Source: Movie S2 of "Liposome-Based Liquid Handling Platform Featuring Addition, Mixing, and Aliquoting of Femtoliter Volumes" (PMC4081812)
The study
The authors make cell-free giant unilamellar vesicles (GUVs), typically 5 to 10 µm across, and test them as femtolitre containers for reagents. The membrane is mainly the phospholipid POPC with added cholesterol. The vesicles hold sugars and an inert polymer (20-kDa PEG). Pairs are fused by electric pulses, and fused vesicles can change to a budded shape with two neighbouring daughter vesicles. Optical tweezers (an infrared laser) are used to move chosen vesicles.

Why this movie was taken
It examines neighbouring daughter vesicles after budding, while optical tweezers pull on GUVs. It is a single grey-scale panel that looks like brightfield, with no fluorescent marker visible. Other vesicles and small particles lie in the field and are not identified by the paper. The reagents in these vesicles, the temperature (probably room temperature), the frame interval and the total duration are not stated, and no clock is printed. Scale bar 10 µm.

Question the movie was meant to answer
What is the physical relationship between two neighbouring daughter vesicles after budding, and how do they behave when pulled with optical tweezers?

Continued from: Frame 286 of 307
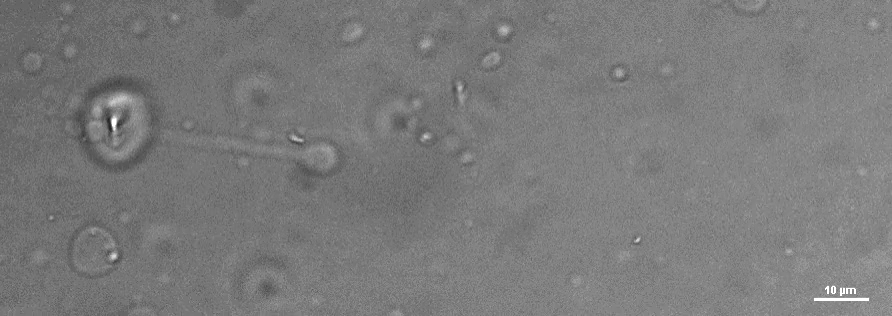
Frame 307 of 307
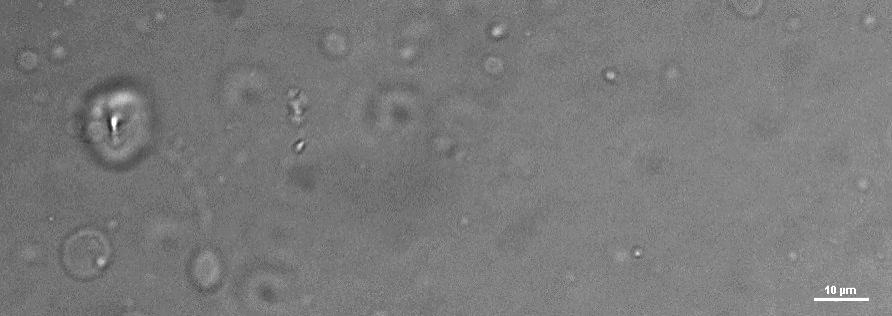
The joined pair ends as a slack, flexible system: the small daughter first recoils slowly, then is swung around its partner without visibly losing its tube. Retraction closes the separation from about 38 to 31 µm, and the daughter slides past a bright particle that hardly moves. It then moves about 4 µm inward, to about 28 µm, and in the last image about 20 µm sideways, ending about 31 µm from the large vesicle. An oval vesicle with a faint, curved tube leading toward the large one is very probably this daughter, since its old place and the old tube line are empty.

Neighbours barely shift, so the laser probably moved it. The steered trap's particle chain comes within about 12 µm of the daughter, stops, and loosens progressively where it lies as the daughter begins to move. The trap has probably dropped its load and taken the daughter, whose oval outline matches its earlier shape when moved about. A taut tether would straighten and resist, so the curve and the oval fit low tension.

Over the movie, the daughters behave as budded but not separated, joined by a retractable membrane tube. Passage of contents between them was not tested.

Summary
These cell-free daughter vesicles behave as one continuous, fluid membrane: two sacs joined by a tube that lengthens when pulled and retracts when released. Times are frame numbers because the interval is unknown, and each image is repeated three times in the file. Budding itself was not filmed.

In frames 1–64, pulling widened the centre-to-centre separation from roughly 55 to 106 µm, without visible shrinkage of either daughter. Around frames 61–66 the small daughter probably escaped its hold. It recoiled rapidly by frame 70, then ever more slowly, reaching about 25 µm separation by frame 151. Meanwhile the tube became a wider, visible band, and both daughters deformed, as expected if returning lipid lowered membrane tension.

At about frame 154 the trap very probably caught the small daughter, which turned oval, came within about 21 µm of its partner and was swung about on its slack tube. A second steady pull, from about frame 193, straightened and thinned the tube. Its contents gathered into swellings, and separation reached about 120 µm near frame 258. The small daughter then escaped and recoiled again, to about 31 µm by frame 301. It was finally swung sideways, and at frame 307 the pair was about 31 µm apart, very probably still joined by a slack, curved tube.

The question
The movie answers this largely but not completely. The daughters are budded but not separated: a thin membrane tether joins them. Tweezers can pull them far apart, yet the small daughter springs back toward its partner when released, while most untethered neighbours barely move.

The tether is faint in frame 1, plainly visible in frames 76–97, around 160–200 and 273–300, and fades during strong extension. Frames 64–97 and 258–286 show the two recoils, the strongest functional evidence. Between these, the tube is often unresolved, so its continuity is inferred from behaviour. The movie does not show whether the tube is open for exchange of contents, and no force was measured. The laser itself is never seen: its position is inferred from bright material it appears to gather and from how vesicles move and deform.

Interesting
1. Swellings form on the stretched tube, move outward with the small daughter and reverse during recoil (frames 200–286). The elongated body of the first pull likewise stays about one-fifth to one-sixth of the way along the lengthening pair, then returns to the large daughter. They may be trapped lumen fluid, implying a hollow tether. I am fairly confident they ride on the tube, less so about what they contain. Separate membrane and lumen dyes would test this, and photobleaching one daughter's lumen would test exchange.

2. The pull seems to grow with extension and fade with slack. In the second stretch the large daughter is displaced from its fixed trap by about 0.3 µm at 36 µm separation and almost 4 µm at 120 µm, then recentres during recoil. The first recoil slows from about 20 µm to under 1 µm per new image (frames 66–124), and the second slows similarly. Rising and falling membrane tension probably explains this, although drag and the trap's effect on a slack vesicle's shape may contribute. I am moderately confident. Calibrated trap force, tube width and true timing would test it.

3. A tube roughly 2 µm wide persists at low tension instead of being absorbed. Excess area, or a preferred membrane curvature, could stabilise it; in other vesicles, weak PEG adsorption on one side of the bilayer generates such curvature and nanotubes (PMC6465328). This is a guess here, and blur may exaggerate the width. Fluorescent membrane imaging while varying osmolarity, sugars or PEG would help.

